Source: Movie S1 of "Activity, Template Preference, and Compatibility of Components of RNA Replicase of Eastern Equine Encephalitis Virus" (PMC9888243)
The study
The authors build a trans-replicase for Eastern equine encephalitis virus (EEEV), in which the viral replicase proteins and a reporter-carrying template RNA are expressed from separate plasmids, so RNA synthesis can be studied without live EEEV. They also test template-carrying cells as sensors of alphavirus infection.

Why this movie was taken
It belongs to the sensor experiments and shows the plasmid-only pairing, with no virus added. Human HEK293T cells were co-transfected with HSPolI-FZsG-EEEV (EEEV template RNA) and CMV-P1234-EEEV (EEEV replicase polyprotein). ZsGreen (green) is encoded under the template's subgenomic promoter and serves as the reporter of viral RNA synthesis by the replicase. Left: ZsGreen fluorescence. Right: transmitted-light view, used to look for cytopathic effect. EVOS M7000 images every 30 min for 24 h; clock printed at top left (the paper does not state exactly what 0 h is counted from). Scale bars 200 µm.

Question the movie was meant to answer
Does the ZsGreen signal change over 24 h in these cells, when and in how many cells, and does the appearance of the cell layer change?

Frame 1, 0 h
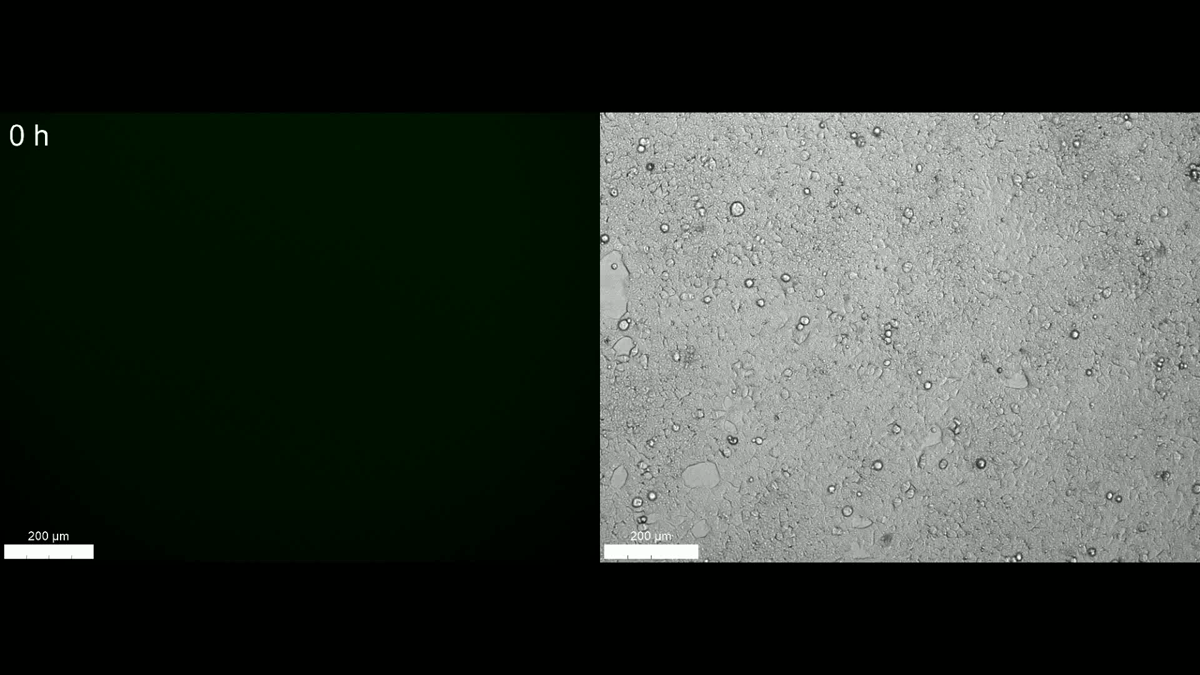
These HEK293T cells have been given the two halves of an EEEV RNA-copying machine on separate plasmids, with no virus. From the CMV plasmid, RNA polymerase II should make mRNA for the P1234 polyprotein, which the nsP2 protease cuts into nsP1 to nsP4. From the other, human RNA polymerase I should transcribe the template RNA in the nucleolus. In alphaviruses generally, the replicase assembles on membranes, in small invaginations called spherules, copies the template into a minus strand, and then uses that strand to make new full-length RNA and, from the internal subgenomic promoter, a shorter capped mRNA. Here that mRNA encodes ZsGreen, so a cell should glow strongly only if it received both plasmids and its replicase is working. The movie asks when and in how many cells this happens, and whether RNA replication without virus harms them.

At 0 h no cell shows detectable ZsGreen; the faint, cell-free haze is background. Replicase and template may be absent, still accumulating, or active with too little mature ZsGreen to see, particularly as the zero point is undefined. The cells form a nearly confluent layer with a few gaps and scattered rounded cells, probably dividing, loosely attached or dying, without widespread cytopathic effect.

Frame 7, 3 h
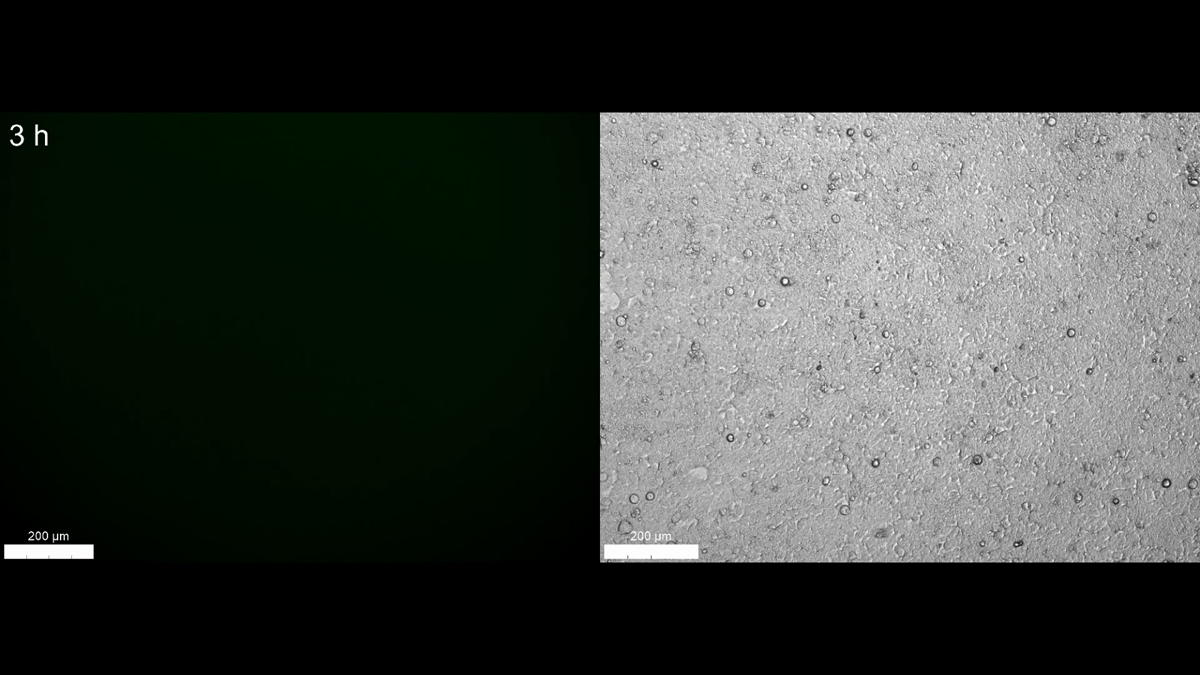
The HEK293T cells are closing the remaining gaps in their layer, while replicase-driven reporter expression is still undetectable. Small gaps between neighbours mostly fill by about 1.5 h, and the largest ones keep shrinking: one of about 2,300 µm² at 0 h is down to about 500 µm² by 2 h, and only remnants are left by 3 h. This is too fast for growth alone in a line that usually doubles in about a day, so cells bordering the gaps are probably spreading and crawling inward, with division adding a little. The layer is therefore healthy enough to move and shows no cytopathic effect; the coarser relief after 0 h is mostly a focus or lighting change.

Most of the bright rounded cells seen at 0 h are gone by 1 h, having probably settled and flattened or floated off, though the focus change makes the exact loss uncertain. A minority stay round and in place from 0.5 to 3 h, longer than mitotic rounding usually lasts, so these are more likely dying, dead or poorly attached.

No cell shows ZsGreen above background. Replicase and template may still be accumulating, or subgenomic mRNA may already be made with too little mature ZsGreen to see; darkness cannot separate these.

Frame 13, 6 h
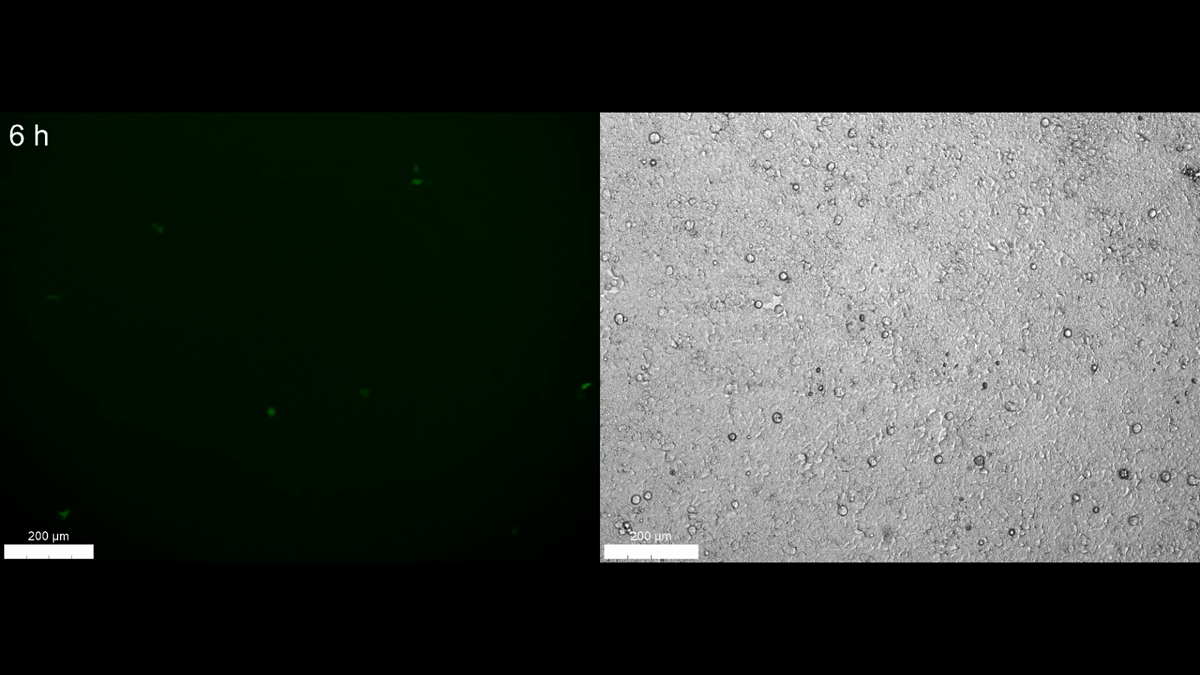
The first HEK293T cells now make detectable ZsGreen, as expected if both plasmids are expressed and the replicase is copying template RNA into subgenomic mRNA. One or two cells are barely above background by 4 to 4.5 h, and about eight or nine spots are visible by 6 h. They switch on asynchronously: one cell, only a trace at 5 h, is among the brightest at 6 h. Plasmid dose and the time replicase and template take to reach working levels probably vary between cells, and amplification could then steepen the rise. The positives are scattered, as expected from independent transfection events. Without a no-replicase control here, some direct expression from the template plasmid cannot be excluded.

The last large gaps fill, although a small new one opens around 5.5 h. Small dark bodies, probably apoptotic fragments, appear locally around 4.5 h, with no ZsGreen evident there. Most of the layer stays intact, so there is no widespread cytopathic effect.

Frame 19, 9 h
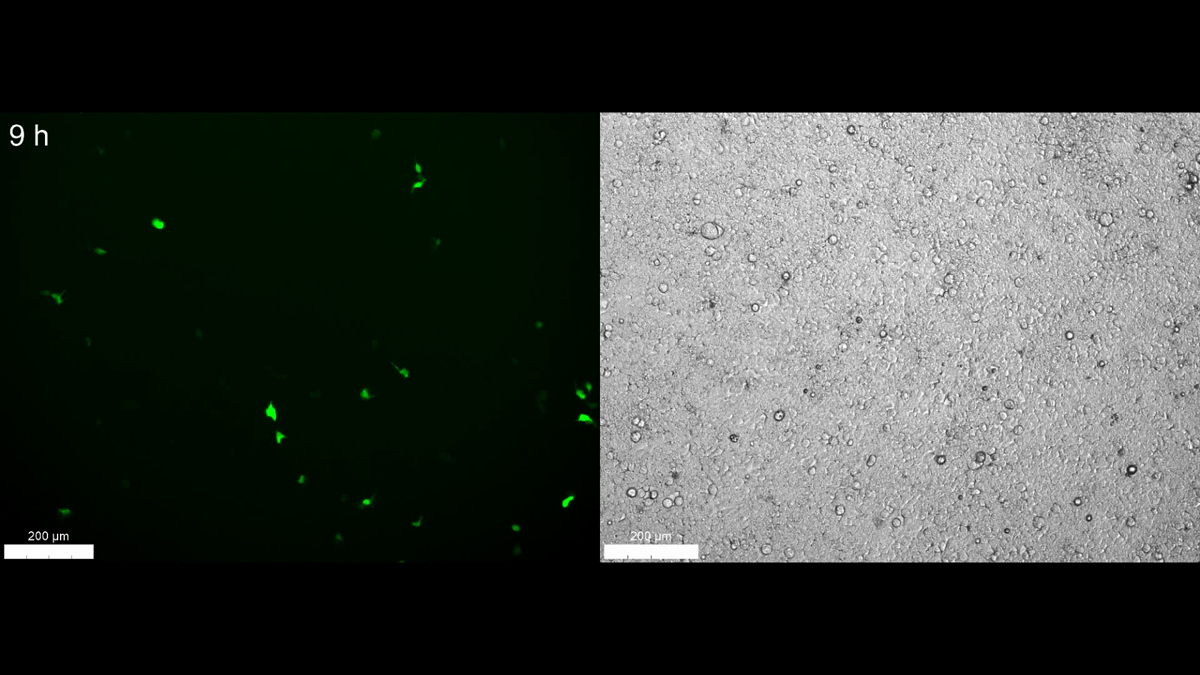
More HEK293T cells cross the detection threshold while those already on keep accumulating ZsGreen, so reporter production is spreading through the transfected population cell by cell. About eight or nine positives at 6 h become roughly 25 to 30 by 9 h, still a small minority. Rates differ widely: one cell is barely detectable at 6.5 h yet among the brightest by 8 h, whereas another, visible since 6 h, stays dim. Copying of template by the replicase probably drives the steep rises, with plasmid dose setting much of the spread. ZsGreen is long-lived, however, so steady translation also raises the signal, and the brightest cells look saturated, hiding further increases.

Some positives lie beside earlier ones, but without structural proteins viral spread is not expected; shared plasmid uptake or division are likelier explanations.

Several positives are elongated with processes, suggesting they remain attached. The late small gap closes by 9 h, and a few swollen round bodies appear, possibly dying cells, without widespread cytopathic effect.

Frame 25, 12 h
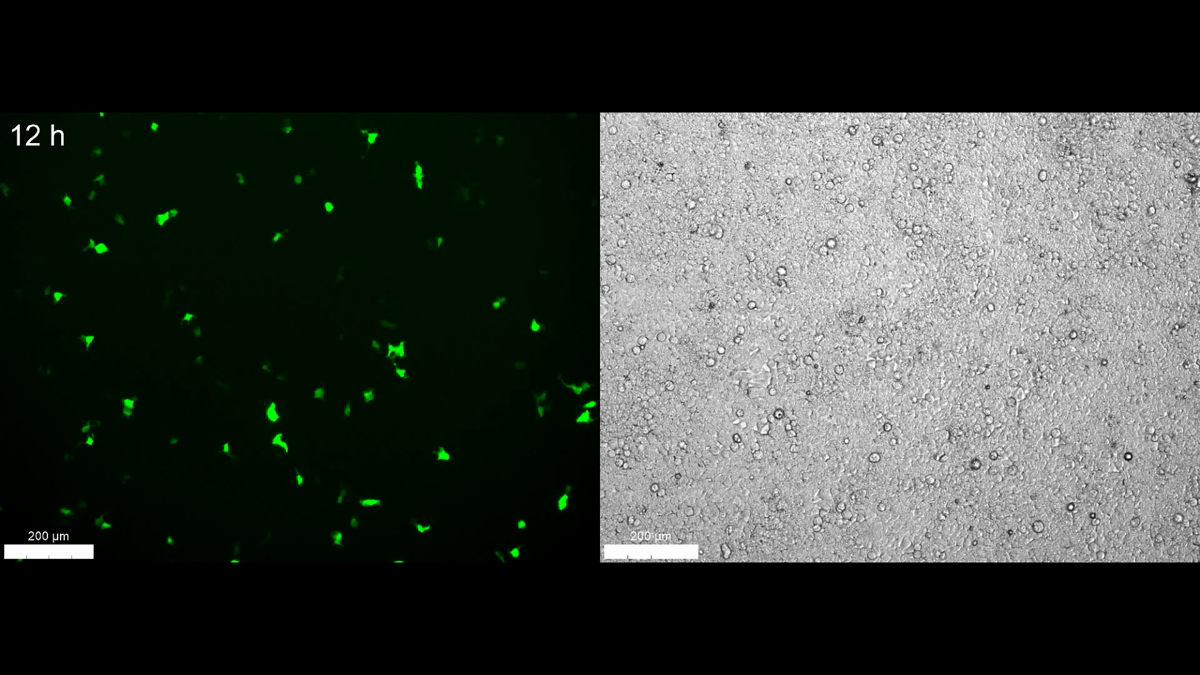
The HEK293T cells are still switching on the reporter, and recruitment shows no plateau: roughly 25 to 30 positives at 9 h become about 60 to 80 by 12 h, depending on how many of the faintest cells are included, probably only a few percent of this crowded layer. New positives appear as separate cells across the field, which fits staggered onset in separately transfected cells. One cell, barely perceptible at 9 h, is clear by 10 h and bright by 11 to 12 h, whereas two neighbours already faint at 9 h stay relatively dim. This contrast suggests that replicase-template output differs between cells as well as start time, although translation and ZsGreen maturation also shape each rise.

The positives persist, and several extend or reshape their processes as they brighten, so reporter production has not visibly rounded or detached them. The layer remains continuous. Small rounded cells seem somewhat more numerous, possibly through crowding, division or death, and two swollen bodies disappear by 12 h, having ruptured or drifted away. Widespread cytopathic effect remains absent.

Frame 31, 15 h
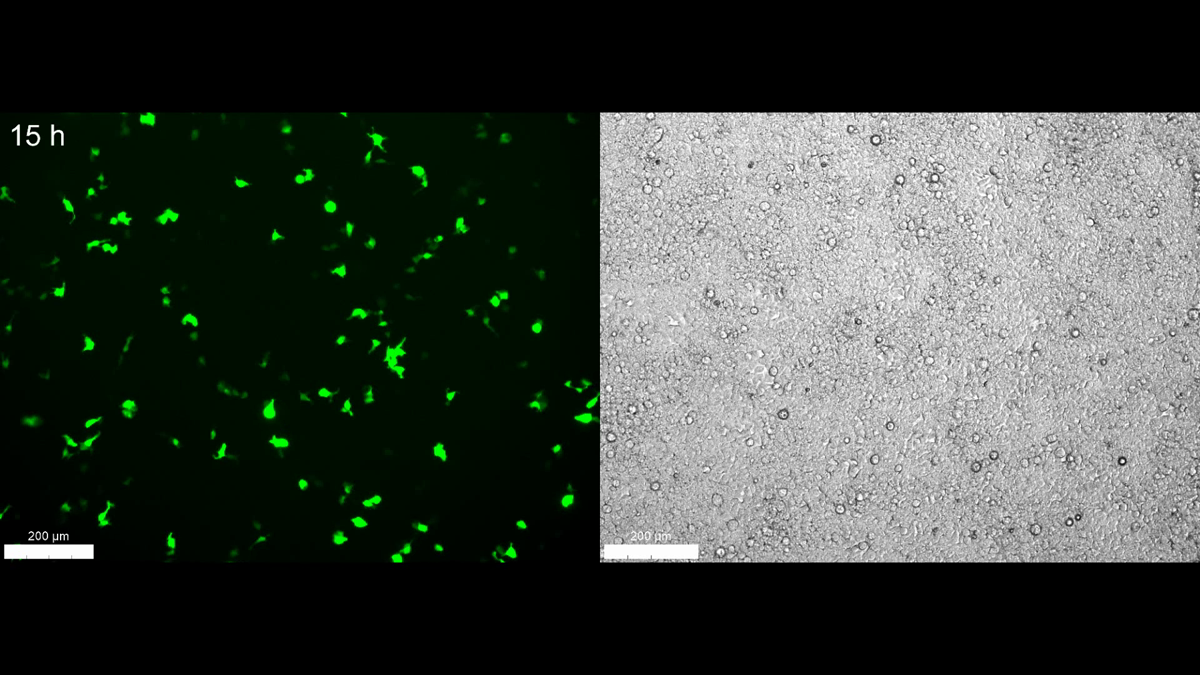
The HEK293T cells keep switching on ZsGreen without sign of a plateau: roughly 60 to 80 positives at 12 h become about 120 to 140 by 15 h, close to a doubling but still a small minority of the layer. Onset remains staggered, and so does the rise. One cell barely perceptible at 12 h brightens gradually to strong signal by 14.5 to 15 h, while another first evident around 13.5 h is bright by 15 h. Others, visible since 12 h, gain little. The steep risers probably carry more active replicase-template complexes, with more subgenomic mRNA to translate, though plasmid dose and reporter stability could give similar differences.

Many positives keep changing shape and extending processes, and adjacent bright cells come into contact, so they remain motile. One bright cell becomes rounder by about 13.5 h and stays round to 15 h; delayed mitosis, loosened attachment or early injury could explain this. The layer stays continuous, with no clear increase in rounded cells and no widespread cytopathic effect.

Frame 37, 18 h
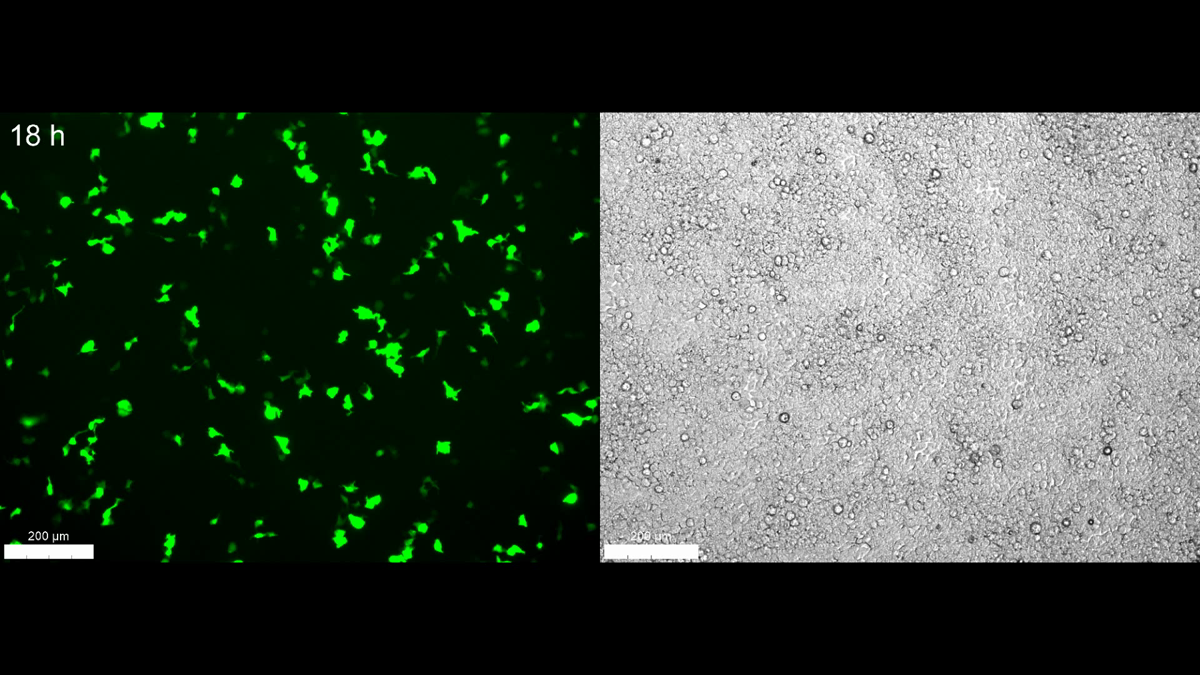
The HEK293T cells continue to switch on ZsGreen, with positives rising from about 120 to 140 at 15 h to roughly 180 to 210 by 18 h, still a minority. Late starters can rise fast: a small group with no evident signal at 15 h is faint at 16 h and bright by 17.5 h, so staggered onset need not mean weak replicase output. Several new positives sit beside others, but at this density neighbours are expected by chance, and the positives as a whole are spread about as randomly as independent transfection would place them. Nothing here suggests spread from cell to cell.

The bright cell that had rounded stays round until 17 h, then becomes irregular by 17.5 h as signal rises beside it. Re-spreading, delayed division or an overlapping neighbour are possible; simple detachment now seems less likely.

Small rounded cells become more numerous in patches from about 17 h, including areas with few ZsGreen-positive cells, and the patches show no preference for positives at 18 h. Crowding and piling up of this dense layer is therefore a likelier cause than replication-driven injury, though some may be dying. The layer remains continuous.

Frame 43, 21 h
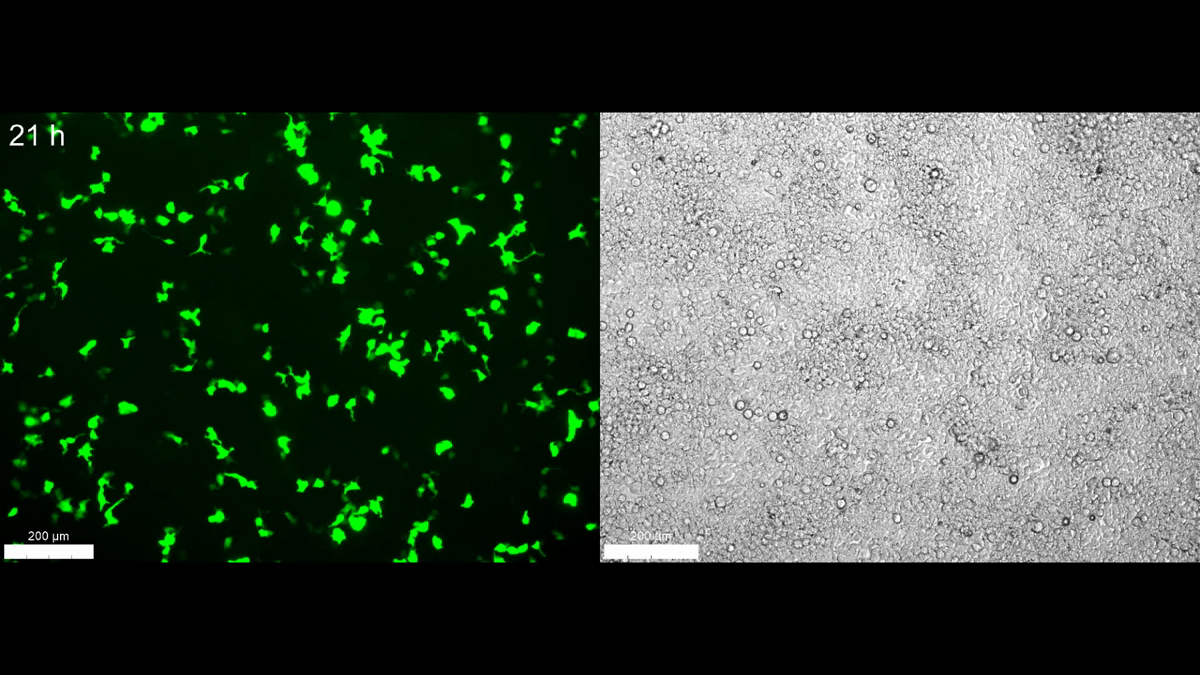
The HEK293T cells are still adding ZsGreen-positive members, but gain now comes as much from brightening of cells already on as from new ones. I estimate about 210 to 250 positives at 21 h, against 180 to 210 at 18 h. Bright cells now touch and merge in the image, which hides some of them, so the smaller gain cannot be called a plateau. A small group dim at 18 h is bright by 19.5 h, and a small elongated cell nearby follows by about 20 h, so subgenomic mRNA is probably still being made and translated in late starters.

Positive cells follow different shape paths. Two neighbours send out long, branching processes by 20.5 h, while a few others lose their processes and round up, one strongly from about 19.5 h. Division, looser attachment or injury could explain the rounding, but those cells keep their signal, so their membranes are probably intact.

Rounded cells become denser in patches, including some with few positives, which again favours crowding over replicase toxicity. The layer remains continuous.

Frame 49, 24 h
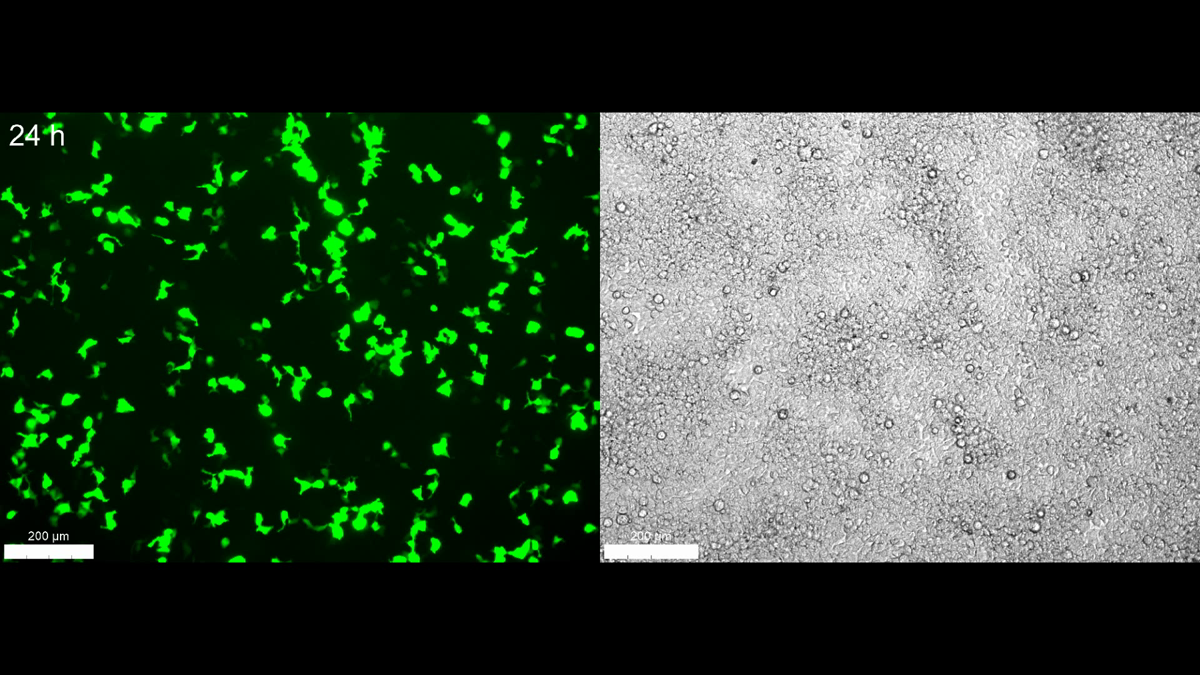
The HEK293T cells keep producing ZsGreen to the end, with roughly 250 to 300 positives at 24 h against 210 to 250 at 21 h. The area they cover grows as much as in the previous three hours, so both recruitment and brightening continue, and crowded clumps hide too many cells to show whether recruitment is slowing. Several dim cells still brighten, including an elongated one that is faint at 22 h and strong by 23.5 h, so late starters probably still make and translate subgenomic mRNA. A small, round, bright body appears abruptly at 23.5 h in a previously dark spot; it is probably a loosened cell or fragment that drifted in, not a new onset.

Rounding can be reversible: one positive, round at 21 to 21.5 h, spreads into a spindle by 22 h, stays so to 23.5 h and is compact again by 24 h, which favours changing attachment over death. Others lengthen their processes, and a neighbouring pair loses them.

The layer stays continuous with patches of rounded cells. Positives overlap these patches slightly more than chance, a weak link that piling up could give. Over 24 h, a growing minority therefore expresses the reporter without widespread cytopathic effect, though the unlabelled majority could hide modest toxicity in positive cells.

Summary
In this two-plasmid system, HEK293T cells should make P1234, process it into nsP1–nsP4, and copy the separately transcribed template into minus strands and then subgenomic mRNA encoding ZsGreen. The movie shows only the last product, in living cells. No cell was detectably positive from 0 to 3 h, while cells bordering gaps closed most of them, probably by spreading and crawling, and most cells rounded at 0 h disappeared by 1 h. The first faint cells appeared at 4–4.5 h, with about eight or nine by 6 h, 25–30 by 9 h, 60–80 by 12 h, 120–140 by 15 h, 180–210 by 18 h and 250–300 by 24 h. Cells switched on asynchronously and brightened at different rates, as expected if plasmid dose and replicase assembly vary between cells. Late gain came from both new cells and brightening; merging of bright neighbours hides whether recruitment slowed after 18 h. Positive cells kept changing shape. The layer stayed continuous, although rounded cells became denser in patches, probably through crowding.

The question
Yes: ZsGreen rises from undetectable at 0–3 h, through first onset at 4–4.5 h, to roughly 250–300 cells at 24 h, still a minority of the layer. The 0, 6, 12, 18 and 24 h frames show this clearly, though overlap and saturation make late counts approximate. The layer closes its gaps by about 6–9 h and gains rounded cells in patches, clearest at 18 and 24 h, without widespread cytopathic effect. For comparison, template-carrying cells given Semliki Forest virus (Movie S2) open many holes from about 12 h, and nothing like that happens here. Modest toxicity in positive cells is not excluded. The movie answers timing and extent clearly, toxicity partly. It cannot alone prove replicase dependence, because it contains no template-only or inactive-replicase control; related alphavirus pairs were tested against a polymerase-dead P1234 for this reason [PMC8475546].

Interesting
1. Cells differ in both onset and rate: some late starters overtake earlier, dim ones. Replicase-template dose or a stochastic start to replication could explain this. For chikungunya virus, changing the nsP4 plasmid ratio altered both the fraction of ZsGreen-positive cells and their brightness [PMC8475546], and two plasmids do not always reach the same cell [PMC4786200]. I am confident of the variation, unsure of its cause here. Tagged nsP3, a plasmid-dose reporter and single-cell minus-strand RNA detection would help.

2. Positives look clumped by 18–24 h, yet from 12 h on they lie no closer together than a random arrangement of the same number. Only the few early positives, at 9 h, have more close neighbours than chance, perhaps as sister cells or through shared plasmid uptake. Independent transfection therefore explains the late pattern without RNA transfer between cells, though merged clumps make the shortest distances unreliable. Nuclear tracking, and co-culture with labelled cells carrying only one component, would test this.

3. Many positives extend branching processes, some over 50 µm, and at least one rounds, spreads and compacts again between 21 and 24 h. Semliki Forest virus nsP1 induces filopodia-like extensions in HEK293-derived cells [PMC2430273], so EEEV nsP1 might contribute. This is a guess, because ZsGreen may simply reveal ordinary HEK293T shapes, and elongated positives also occur with the chikungunya pair (Movie S3). Compare cells expressing ZsGreen alone, polymerase-dead replicase or membrane-binding-defective nsP1.

